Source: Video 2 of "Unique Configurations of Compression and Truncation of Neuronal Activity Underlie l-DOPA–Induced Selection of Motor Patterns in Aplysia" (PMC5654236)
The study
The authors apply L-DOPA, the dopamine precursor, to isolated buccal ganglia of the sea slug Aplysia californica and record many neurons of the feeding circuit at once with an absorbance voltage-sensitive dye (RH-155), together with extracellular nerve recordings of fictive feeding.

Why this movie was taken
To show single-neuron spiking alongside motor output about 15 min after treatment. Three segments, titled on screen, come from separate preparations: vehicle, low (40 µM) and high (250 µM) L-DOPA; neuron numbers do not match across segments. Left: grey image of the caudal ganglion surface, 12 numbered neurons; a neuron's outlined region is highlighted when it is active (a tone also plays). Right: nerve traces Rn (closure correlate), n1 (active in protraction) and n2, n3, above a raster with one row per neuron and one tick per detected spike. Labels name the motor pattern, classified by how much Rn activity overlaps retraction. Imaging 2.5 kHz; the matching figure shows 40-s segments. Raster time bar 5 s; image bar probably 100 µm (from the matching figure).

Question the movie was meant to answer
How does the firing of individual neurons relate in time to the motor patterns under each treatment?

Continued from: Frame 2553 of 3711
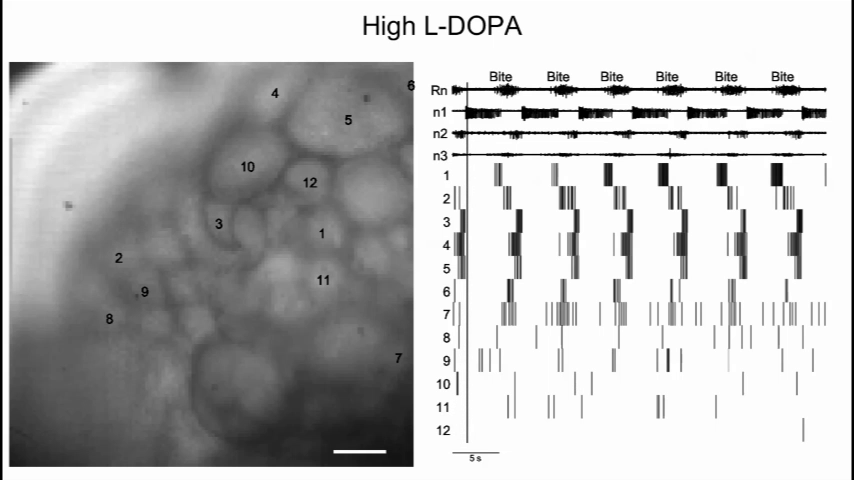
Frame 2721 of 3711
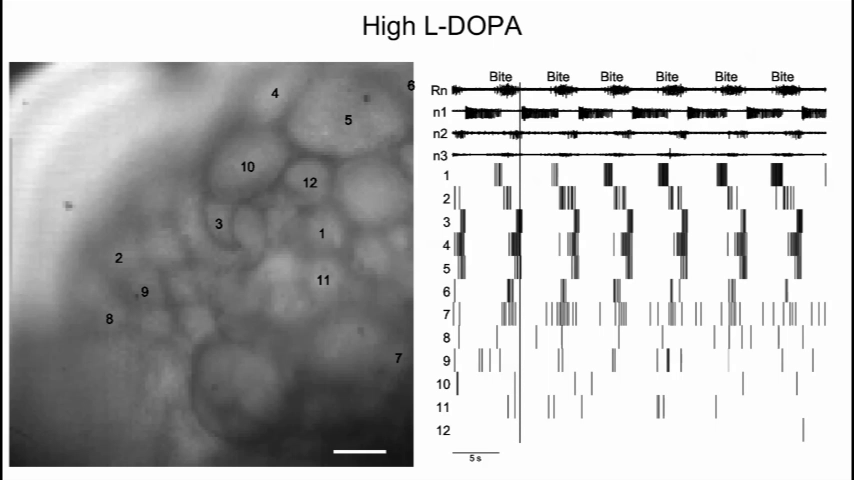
The network runs a complete bite in about 6 s, passing activity through successive groups of neurons. n1 sustains protraction for nearly 4 s while almost all twelve cells stay silent, except for scattered spikes in neuron 9. Neuron 1 then lights up and fires densely through the last second or so of protraction, as Rn begins to rise, and stops close to the end of n1's discharge. It may therefore help prepare the switch, or simply share the drive that builds before it.

In retraction, 7 and 2 start first, then 6 and 4, and finally 5 and 3. Neuron 6 begins about half a second after n1 stops, so it belongs to retraction more clearly than I implied. Rn is strongest before 3 and 5 join, so these late cells cannot initiate closure; they may shape its end or another retraction movement. They are still firing as the interval closes, and the plotted n1 discharge resumes almost immediately, consistent with a direct handover from retraction to the next protraction.

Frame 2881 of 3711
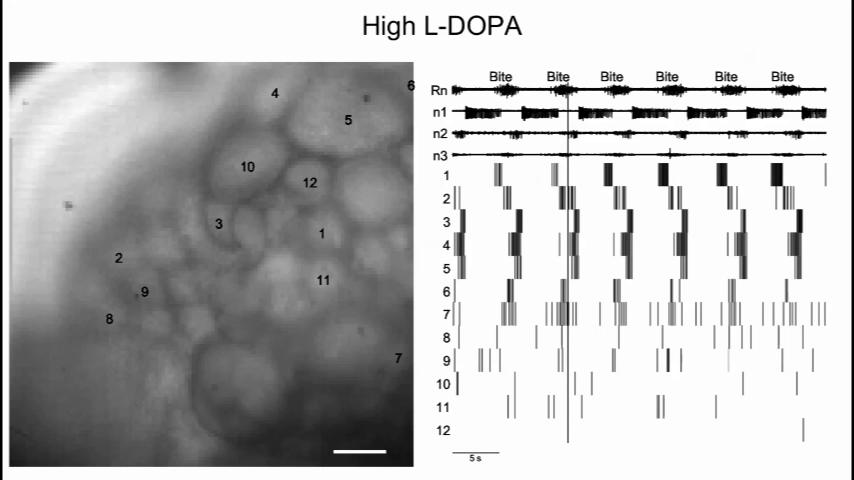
The network hands retraction straight over to the next protraction and, about 5 s later, is back in early retraction with closure near its peak. Neurons 3, 4 and 5 stop almost together as n1 resumes, again consistent with inhibition from the protraction circuit or loss of shared drive. Nearly every numbered cell then stays quiet for over 2 s, apart from a spike in 8; even neuron 9, which fired during the last protraction, is silent, so its firing there is not fixed to the phase.

Excitation builds before the switch: 7 and 11 fire scattered spikes, followed by 1 as Rn rises. Neuron 1 fires more sparsely than in the previous bite, yet n1 still stops after about 4 s, so a dense burst in 1 is probably not what times the switch. Just afterward 2 and 8 light together, and 6 bursts briefly, while 3 and 5 still wait. I placed 7 at the start of retraction, but here it begins about a second earlier.

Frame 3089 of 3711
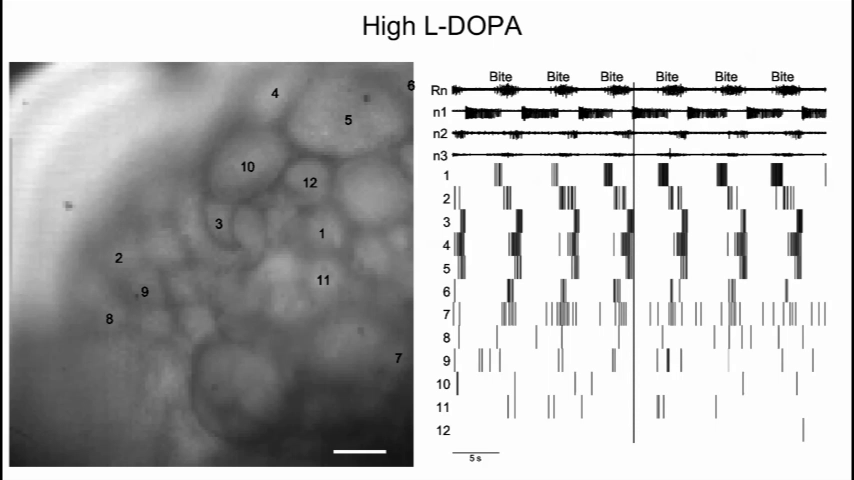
The network finishes one retraction, runs another whole bite, and is just re-entering protraction about 7 s later. Neurons 3, 4 and 5 again close retraction and stop as n1 resumes, now for a third time and once more at the end of the interval. That consistency supports a direct handover, probably by inhibition from the protraction circuit, though loss of shared drive would look similar.

Protraction stays nearly silent in the numbered cells, with isolated spikes in 7, 10 and 11. Neuron 1 then fires densely over the last second and lights up as Rn begins to rise. Protraction lasts about 3.7 s, only slightly shorter than the 4 s or so when 1 fired sparsely. So 1's burst strength probably reflects rising drive more than it times the switch, though a small advance cannot be excluded from single bites.

Neuron 2 takes over as 1 and n1 stop, and lights up there; 6, 7 and 9 fire around or soon after the switch, 4 follows, and 3 and 5 come last. Neuron 6 starts almost as n1 stops, so the half-second lag I described isn't fixed.

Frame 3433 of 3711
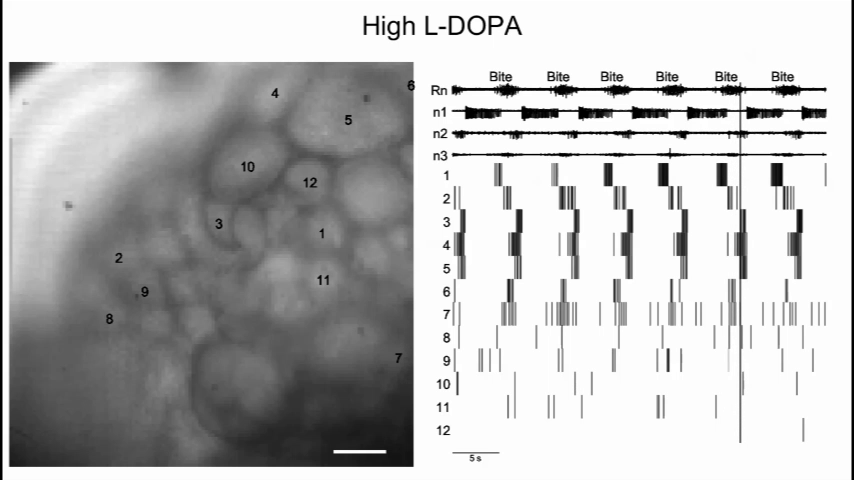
The network completes a fourth bite, hands straight over to protraction, and is late in the fifth retraction about 11 s later. A core sequence repeats both times: neuron 1 fires densely over the last second of protraction as Rn rises, 2 and 6 join around the switch (lighting together in the first bite), 4 follows, and 3 and 5 come last. In the fifth bite, 3 and 5 are only just starting as Rn wanes, which again argues that they act at the end of closure rather than drive it.

Other cells are looser. Neuron 9 bursts at the fourth switch but barely fires at the fifth, and 6 is sparse, then denser. Neuron 7 also spikes early in the fifth protraction, so it is less tied to the switch than I implied. Bite timing barely changes, so the pattern generator probably does not depend on these variable cells, which may fire only when shared input reaches threshold. Neuron 12 stays silent, so high L-DOPA still recruits neurons selectively.

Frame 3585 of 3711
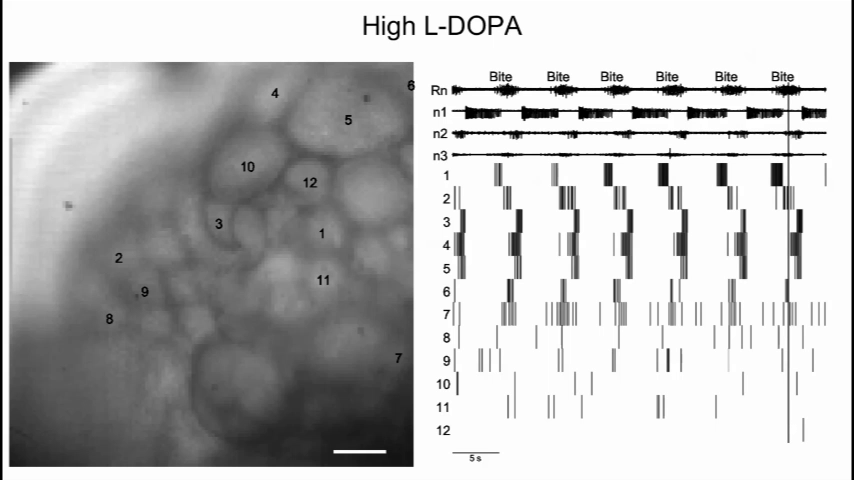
The network ends its fifth retraction, goes straight into protraction, and about 5 s later has just crossed into the sixth retraction. Neurons 3, 4 and 5 stop together as n1 resumes. For most of the next 4 s the numbered cells give only isolated spikes, mainly in 7 and 8, so this protraction again runs with little visible help from them.

Neuron 1 then lights up and fires densely for just over a second as Rn starts to rise, and stops almost together with n1. Because Rn stays near its peak after 1 falls silent, 1 cannot sustain closure output. Its abrupt stop suggests that inhibition at the switch, probably from retraction interneurons such as B64, reaches it along with the protraction circuit.

Neuron 2 takes over at about the moment n1 stops, after one stray spike in late protraction, and 6 bursts about 0.2 s later. Neuron 6 therefore keeps to retraction, while 2 can reach threshold slightly before it. Neurons 3 and 5 have not yet joined, keeping their late place in the sequence.

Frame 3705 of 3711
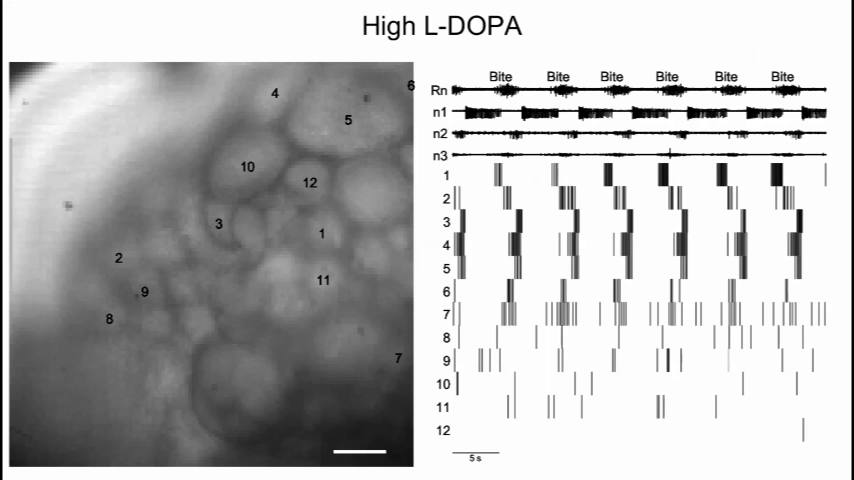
The network finishes its sixth bite and goes straight into another protraction, which the record cuts off after about 2.5 s. Neuron 4 lights first, then 3 and 5 join it, and all three stop as n1 resumes. This last handover matches the earlier ones, so reciprocal inhibition between the retraction and protraction circuits remains the likeliest explanation. Neurons 8 and 12 each fire one spike near the switch, so 12 isn't wholly silent, as I implied, but is barely recruited.

Protraction again runs with only isolated spikes in 7 and 9. Neuron 1 fires just as the record ends, about when its late-protraction burst usually starts, so this is probably the next build-up.

Across the three segments, neurons keep preferred places in each ganglion's pattern while pattern frequency and closure timing differ. That fits dopamine acting on the pattern generator, but separate preparations, without matched cells, cannot show that L-DOPA retimed any individual neuron.

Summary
The isolated buccal ganglion generates feeding patterns by alternating protraction (n1) with retraction, while closure (Rn) timing sets the function. Times are read from each 40-s raster.

- Vehicle: The ganglion idles for about 18 s, with excitatory events roughly every 5 s that burst neuron 9 and bring a few others to threshold. n1 then drives protraction until about 30 s. The network switches to retraction with Rn and n3 at once and n2 about 1 s later, and recruits neurons in a staggered order. Closure and the numbered cells stop sharply near 38 s (swallow), while n2 and n3 fire on.
- Low L-DOPA: A second ganglion produces three intermediate patterns, with strong discharges near 13, 23 and 35 s and one ending at the start. Each follows a slow build-up in which Rn rises and then falls as the discharge begins. The discharge passes from neuron 7 through 6 to 1–4, with a delayed burst in 5.
- High L-DOPA: A third ganglion makes six bites about 6 s apart without pausing. Neuron 1 fires late in protraction, 2 and 6 mostly at or just after the switch, and 3–5 late in retraction.

Reciprocal inhibition probably produces these switches, but the movie records spikes and not synapses.

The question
Individual neurons fire at preferred places within the motor pattern, and many change over at phase boundaries.

- Vehicle: Most numbered cells fire in retraction, in staggered order, while 9 bursts before the switch (frames 1001, 1233).
- Low L-DOPA: The 7→6→1–3 order recurs every cycle, with 4 joining at a variable point, whereas 2, 10 and 11 vary during the build-up (frames 1769, 1945, 2169, 2305, 2465). The phase boundary is less obvious here; the label positions suggest that retraction starts with the strong discharge.
- High L-DOPA: Neurons 1, 3, 4 and 5 repeat their places tightly across bites, while 7 and 9 are looser (frames 2721, 3089, 3433, 3705).

The movie answers the timing question clearly for high L-DOPA, fairly well for low L-DOPA, and only partly for vehicle, which has one pattern. It cannot compare treatments cell by cell, because preparations and neurons differ.

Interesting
1. In vehicle, neuron 9's bursts go from about 5 s apart to 1.3–3 s apart during protraction, and the last two are short and dense. Excitation may build towards the switch, although a weak pair of spikes among them breaks a smooth trend. Confidence is low, from one pattern. Recording 9 intracellularly, and briefly depolarizing or silencing it during protraction, would show whether it advances the switch or only reports it.

2. In low L-DOPA, stronger closure drive accompanies more firing in 2 and less late build-up firing in 11, yet the order of 7, 6 and 1–3 is unchanged. In the weak-closure cycle, 11 also loses the burst it fires alongside 7 in the others. Closure and the core relay may be controlled separately, with 11 tied to closure. Confidence is low to moderate, since only three cycles show it. Many more cycles should be correlated, then 2 and 11 driven or silenced while Rn and relay timing are measured.

3. In high L-DOPA, neuron 1's late-protraction burst is sparsest in the second bite (about 0.7 s) and dense and about 1.4 s long by the sixth, while the interval between protraction onsets stays at 5.7–6.4 s. Its excitability or input may vary independently of the rhythm. Confidence is moderate. Current-pulse tests across cycles, with and without a dopamine antagonist, would separate excitability from synaptic drive.

